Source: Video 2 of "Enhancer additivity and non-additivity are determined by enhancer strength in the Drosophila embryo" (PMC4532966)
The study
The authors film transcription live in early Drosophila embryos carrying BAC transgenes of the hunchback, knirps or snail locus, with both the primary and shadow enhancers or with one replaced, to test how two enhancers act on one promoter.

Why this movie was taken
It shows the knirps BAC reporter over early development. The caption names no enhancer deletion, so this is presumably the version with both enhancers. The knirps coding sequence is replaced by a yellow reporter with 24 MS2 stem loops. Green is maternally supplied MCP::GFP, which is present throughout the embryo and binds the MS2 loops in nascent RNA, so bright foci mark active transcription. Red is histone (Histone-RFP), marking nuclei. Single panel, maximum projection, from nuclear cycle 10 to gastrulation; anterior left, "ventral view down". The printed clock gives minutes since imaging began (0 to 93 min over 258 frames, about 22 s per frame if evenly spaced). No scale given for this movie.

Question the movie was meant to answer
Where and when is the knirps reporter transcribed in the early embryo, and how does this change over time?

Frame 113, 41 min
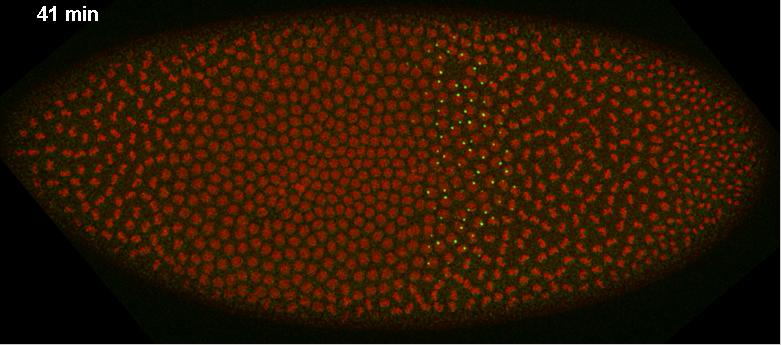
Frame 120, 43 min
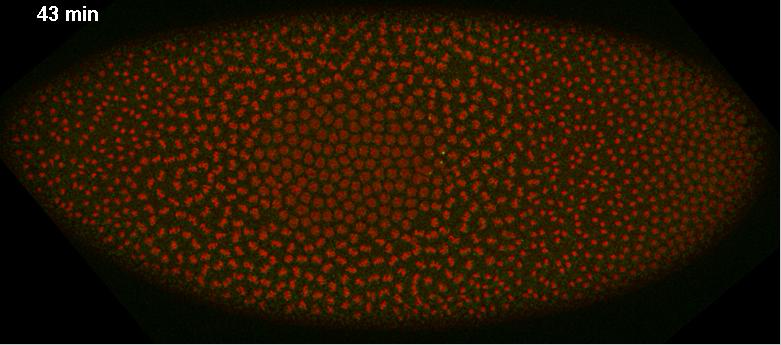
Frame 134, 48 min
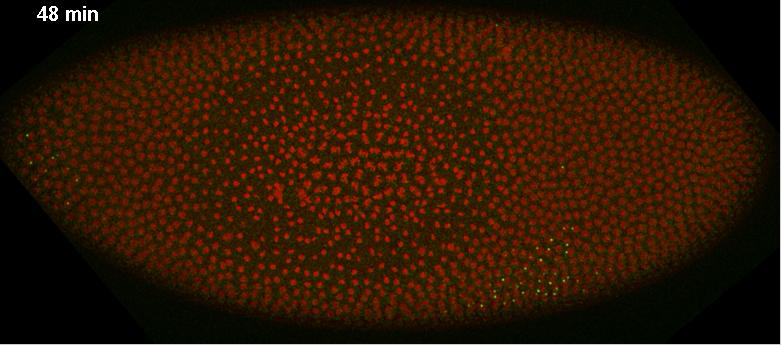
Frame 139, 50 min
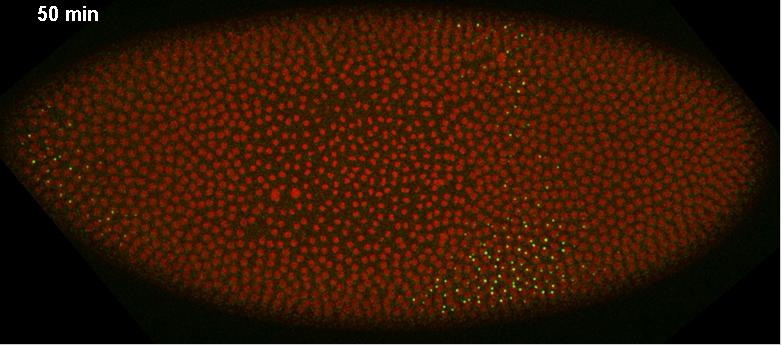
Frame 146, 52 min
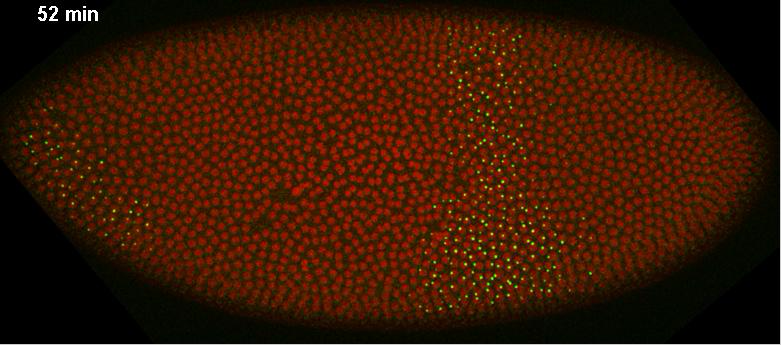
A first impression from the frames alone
The abdominal band restarts on the presumed ventral flank before the other flank in cycle 14. Seen: in cycle 14, reporter foci are already numerous on the lower flank (frames 134-139) while the opposite flank is nearly dark. The lead is about one and a half minutes, yet the two flanks decondensed within about half a minute of each other. Cycle 13 showed a smaller lead on the same flank (frames 83-89). Known: the abdominal knirps domain is usually explained by anterior-posterior gap input. Inference: a dorsoventral factor such as Dorsal, or a Dorsal-dependent factor, may shorten the start-up time of the promoter. The background does not predict this.

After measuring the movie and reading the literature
Knirps band restarts sooner on the ventral side
In the one fly embryo filmed, the knirps abdominal band switches back on first on its ventral side after the last synchronous nuclear division, partly because those nuclei leave division earlier and partly because they then take less time to switch on, most strikingly at the band's rear edge; the cause was not tested.

First, what is missing: one knirps embryo, no Dorsal perturbation, no single-enhancer movie. Cause is therefore untested.

After the thirteenth mitosis the knirps abdominal band does not return all at once. The ventral flank lights first: at frame 139 the two main ventral bins hold 33 and 48 foci, the two top bins 7 and 7. The lower edge is ventral, because epithelium is drawn in there at gastrulation. The observation holds, in 1 of 1 knirps movies.

Division sweeps the embryo as a wave, so I tracked nuclei and measured the lag from local decondensation to first focus. In a mid-band slice ventral nuclei leave mitosis about 0.4 min before dorsal ones and 1.4 min before lateral ones; that is cell-cycle timing. A lag difference remains: 29 of 49 ventral nuclei have a focus within 3.25 min of exit, against 16 of 42 dorsal and 16 of 43 lateral. It survives matching of exit times and scoring at 30% or 50% of each nucleus's own peak, so dim dorsal foci do not explain it.

Several measurements oppose a general ventral speed-up. The anterior slice shows no resolved difference. The fastest nuclei take 2.15-2.43 min everywhere. Relative to each zone's own posterior edge the ventral lead is not seen, though that estimate is wide and partly circular. With low thresholds and the wider exit window, dorsal-ventral p is 0.13-0.21. The hunchback control drifts by up to 0.65 min between flanks near its boundary, close to the mid-band effect.

The gap is largest posteriorly, 3.6 min, or about 2 min on the own-peak scale where only 8 of 30 dorsal nuclei can be scored. The ventral band is wider there, 184 px overall against 104. The likeliest reading is earlier exit plus a known asymmetric domain seen in time, with a mid-band remainder that may be dorsoventral input or variation of this embryo. Cycle 13 leans the same way by raw counts, not by a reliable aligned test.

The paper plots AP position and time only (Figures 2, 3, 5), but its FISH shows the ventral flare. Nearest opened work, PMC3217930, describes the asymmetry and finds geometry insufficient. What is left as new is the onset lag in one embryo. Dorsal is neither supported specifically nor excluded. The deciding test is lag at fixed distance from the band's edges in embryos with uniform or absent Dorsal.

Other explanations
1. Dorsal-pathway input, direct or indirect, shortening start-up across the band (about 20%; untested). For: lag mid-band is shorter ventrally in 29/49 versus 16/42 dorsal nuclei on within 3.25 min, and survives peak scaling and exit matching. Against: no resolved anterior effect, unchanged minimum lag, no perturbation.
2. Mitotic wave as the whole cause (about 5%). For: ventral nuclei do exit earlier. Against: a lag difference remains at matched exit times. As part cause it is seen.
3. Detection or depth (about 5%). For: dorsal foci somewhat dimmer (median peak 78 versus 85-86; bin means 58-65 versus 74-82). Against: difference persists at 30% and 50% of own peak; lateral centre behaves like dorsal, so a symmetric flank effect does not fit.
4. Individual variation, tilt or flank drift of this one embryo (about 15% for the mid-band residual). For: n = 1; hunchback flank drift reaches 0.65 min. Against: posterior gap far exceeds this; ventral flare is in fixed embryos too.

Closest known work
Nearest: PMC3217930 (opened, passages): gap proteins including Kni have DV asymmetry with posterior splaying; geometry alone does not explain it; DV-system input or missing posterior determinants suggested. Same asymmetry; it models protein patterns, not live onset.
PMC4532966 (source, opened): same reporter, ventral flare visible, timing not reported.
PMC1794436 (opened, passages): Figure 8 caption compares kni at ventral and dorsal midlines, fixed tissue; figure image not seen.
PMC1794437 (opened, passages): gap and pair-rule stripes curve; ftz stripes straighten in gd and Toll mutants. No knirps onset.
PMC9019726 (opened, passages): live gap reporters under optogenetic Bicoid; no DV onset comparison in the passages read.
Left as new: only the per-nucleus onset lag after mitosis in one embryo.

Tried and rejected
Median raw histone intensity as exit marker: too shallow, replaced by local contrast. First regression included edge artefacts at y = 344; removed. Cycle 13 exit timing noisy. Detection brightness as full explanation: rejected by own-peak scoring. Snail movie viewed but not measured, as its own DV pattern makes it no control. Ten literature searches gave no paper on DV timing of knirps onset; titles and abstracts of open papers only, so older or closed work is not excluded.

